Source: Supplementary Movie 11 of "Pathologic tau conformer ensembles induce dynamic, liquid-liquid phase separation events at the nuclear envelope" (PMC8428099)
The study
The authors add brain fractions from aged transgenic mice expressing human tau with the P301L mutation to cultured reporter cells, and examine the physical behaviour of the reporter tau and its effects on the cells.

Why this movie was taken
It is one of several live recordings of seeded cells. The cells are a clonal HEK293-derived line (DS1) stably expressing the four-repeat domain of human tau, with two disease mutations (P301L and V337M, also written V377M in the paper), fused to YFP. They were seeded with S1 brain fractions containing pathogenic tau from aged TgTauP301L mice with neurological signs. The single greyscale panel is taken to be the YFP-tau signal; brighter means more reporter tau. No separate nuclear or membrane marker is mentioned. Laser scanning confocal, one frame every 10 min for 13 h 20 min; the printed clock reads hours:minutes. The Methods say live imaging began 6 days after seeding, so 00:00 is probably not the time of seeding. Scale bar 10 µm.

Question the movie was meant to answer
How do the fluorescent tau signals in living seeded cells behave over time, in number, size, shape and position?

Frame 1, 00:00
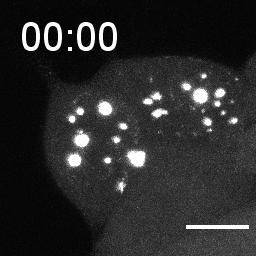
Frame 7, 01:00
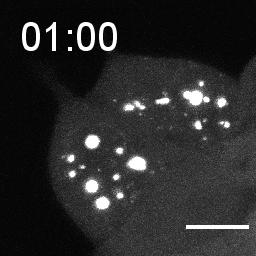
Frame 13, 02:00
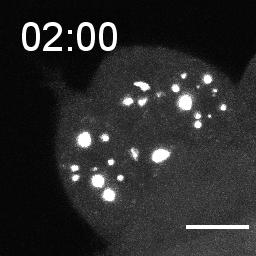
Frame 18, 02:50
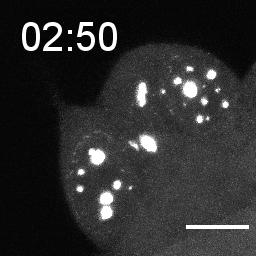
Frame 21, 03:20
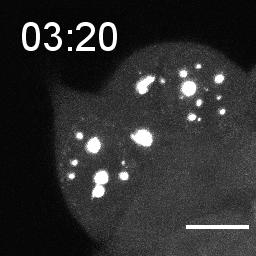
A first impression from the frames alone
Size-selective growth resembling coarsening: the largest sphere enlarges while smaller bodies hardly grow and fewer are visible late. Seen and noted: the right-hand sphere widens from about 2.3 to 3.1 µm, while a medium neighbour gains only about 10%. Fewer medium satellites appear in the plane at 13:20 than at 11:40. Known from other systems: transfer of material from small to large condensates, or capture of small bodies, produces such coarsening, whereas simple recruitment from a shared soluble pool need not favour the largest. Inference: molecular exchange or particle capture may contribute even though visible contacts rarely fuse. Saturation could widen bright bodies more than dim ones, and satellites may roll out of plane.

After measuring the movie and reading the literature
Biggest tau ball grows; neighbours behave unevenly
In one nucleus, the largest ball of fluorescent tau roughly doubles in apparent volume over 13 hours, as the authors already plotted, while its smaller neighbours grow, stay level or slightly shrink, and the source of the added material remains untested.

What cannot be tested here comes first: the bodies are clipped to white, one plane is shown, and no photoconversion or recovery data exist for them. The source of the added material is therefore inference. Everything below concerns one nucleus.

The cells gather a fluorescent tau fragment into round bodies. The right-hand nucleus holds one large sphere ringed by smaller ones. Its inscribed diameter goes from 2.26 to 2.98 µm, with the same trend at four grey levels. Diffuse brightness rises 13-22% and exaggerates this, yet brightness alone would need a 1.8-2.9-fold rise. Rescaled volume still goes from 10.3 to 18.9 µm³.

The neighbours are uneven. Compared over identical frames, 5 of 9 satellite tracks grow relatively slower than the sphere at a fixed threshold and 4 of 9 do not; after brightness scaling 7 of 9 are slower. Three shrink beyond two standard errors at the strictest scaled level. Growth is not ordered by size. The count of satellites above 0.9 µm is flat for twelve hours, then falls in the last nine frames.

Could the small feed the large? At fixed threshold, summed satellite volume does not fall before 11:50, while the sphere gains 7.7 µm³. After scaling, satellites lose about a quarter to a half of the gain, depending on threshold and baseline, and over the whole movie 57-69%. I therefore favour the soluble pool or unseen bodies for the earlier growth only at about even odds.

Late capture is plausible. Two satellites touch the sphere at frame 74, become a bump and a shoulder, and are gone at 81, when the sphere's gain roughly matches satellite loss. A body sliding behind would look alike. Fewer, larger bodies appear in 2 of 5 other movies opened: Movie 14, where the count first rose, and Movie 13 by eye. Unseeded controls were not opened. A left-hand sphere in this movie shows no clear growth after scaling.

The authors already plot this sphere. Fig. 2e marks it droplet 1, about 4.0 to 7.4 µm², the largest gain of four outlined droplets, labelled 'droplet fusions'. Satellites are not plotted. Its 03:00 panel looks like the 06:00 frame. Aggregate coarsening in living cells is known for polyQ with p62.

Verdict: growth confirmed and published; satellite behaviour mixed; coarsening neither shown nor excluded. The authors' z-stacks could settle it if unsaturated.

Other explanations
1) Coalescence or capture as main source (the authors label these 'droplet fusions'): about 20%; that at least one real fusion occurs in the last 70 min: about 65%. For: contact, bump, shoulder, gone at frames 74-81; matching last-bin gain and loss; volume 16.8 before v 19.7 at frame 81 (one frame); merging in Movie 14; z-plane fusion in ES1 cells. Against: most growth precedes it; earlier contacts separate; a body sliding behind the sphere looks alike.
2) Ostwald-type transfer as main source: about 15%. For: 3 of 9 satellites shrink beyond 2 SE at scaled level 200, one of 9 clearly at scaled 150; scaled satellite volume falls up to about half of the gain before 11:50. Against: equally small tracks 0 and 9+30 grow at every threshold; no shrinkage at fixed thresholds beyond 2 SE; counts flat to frame 72. The scaling itself may over-correct.
3) Brightness, saturation, focus, or the sphere moving toward its equator as main cause: about 15%. For: clipping, 13-22% diffuse rise, single plane. Against: 1.8-2.9-fold brightening needed; model gives +1 to +5% for a 2.4 µm sphere under a 1.2-fold rise.
Model limits: equal surface addition predicts 1.0-1.6 µm satellites gain 30-131%, more than most tracked ones; brightness, density and blur were assumed, so this only disfavours it.

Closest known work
Nearest: PMC8428099 (opened): same movie and same sphere, growth plotted. Left as new: only the same-frame comparison with satellites and the volume budget, which are inconclusive. PMC11163288 (passages opened): p62 condensates gather polyQ aggregates that coarsen in living cells; different protein and mechanism. PMC12934672 (passages opened): nuclear tau aggregates in HEK293T biosensor cells form in speckles by secondary seeding; size-dependent growth not found in the passages read. Opening only: PMC9934293, PMC8613291 and PMC11574006, PMC13643503.

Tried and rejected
Thresholded satellite areas were replaced by ray-based radii and same-frame comparison, because contacts and brightness drift bias them. Left-cell tracking lost or swapped 2 of 3 seeds (66 and 57 of 81 frames); the third grew 0.85 %/h fixed and 0.22 (SE 0.17) scaled, i.e. no clear growth after scaling, which speaks against general growth of large bodies. Tracks 21 and 50 are near the blur limit. 'None of the larger satellites shrinks', in my first draft, was wrong after brightness scaling and is withdrawn. 'None fuse' is also not tenable given frames 74-81. First literature search returned mostly metallurgy, so absence there is weak evidence.

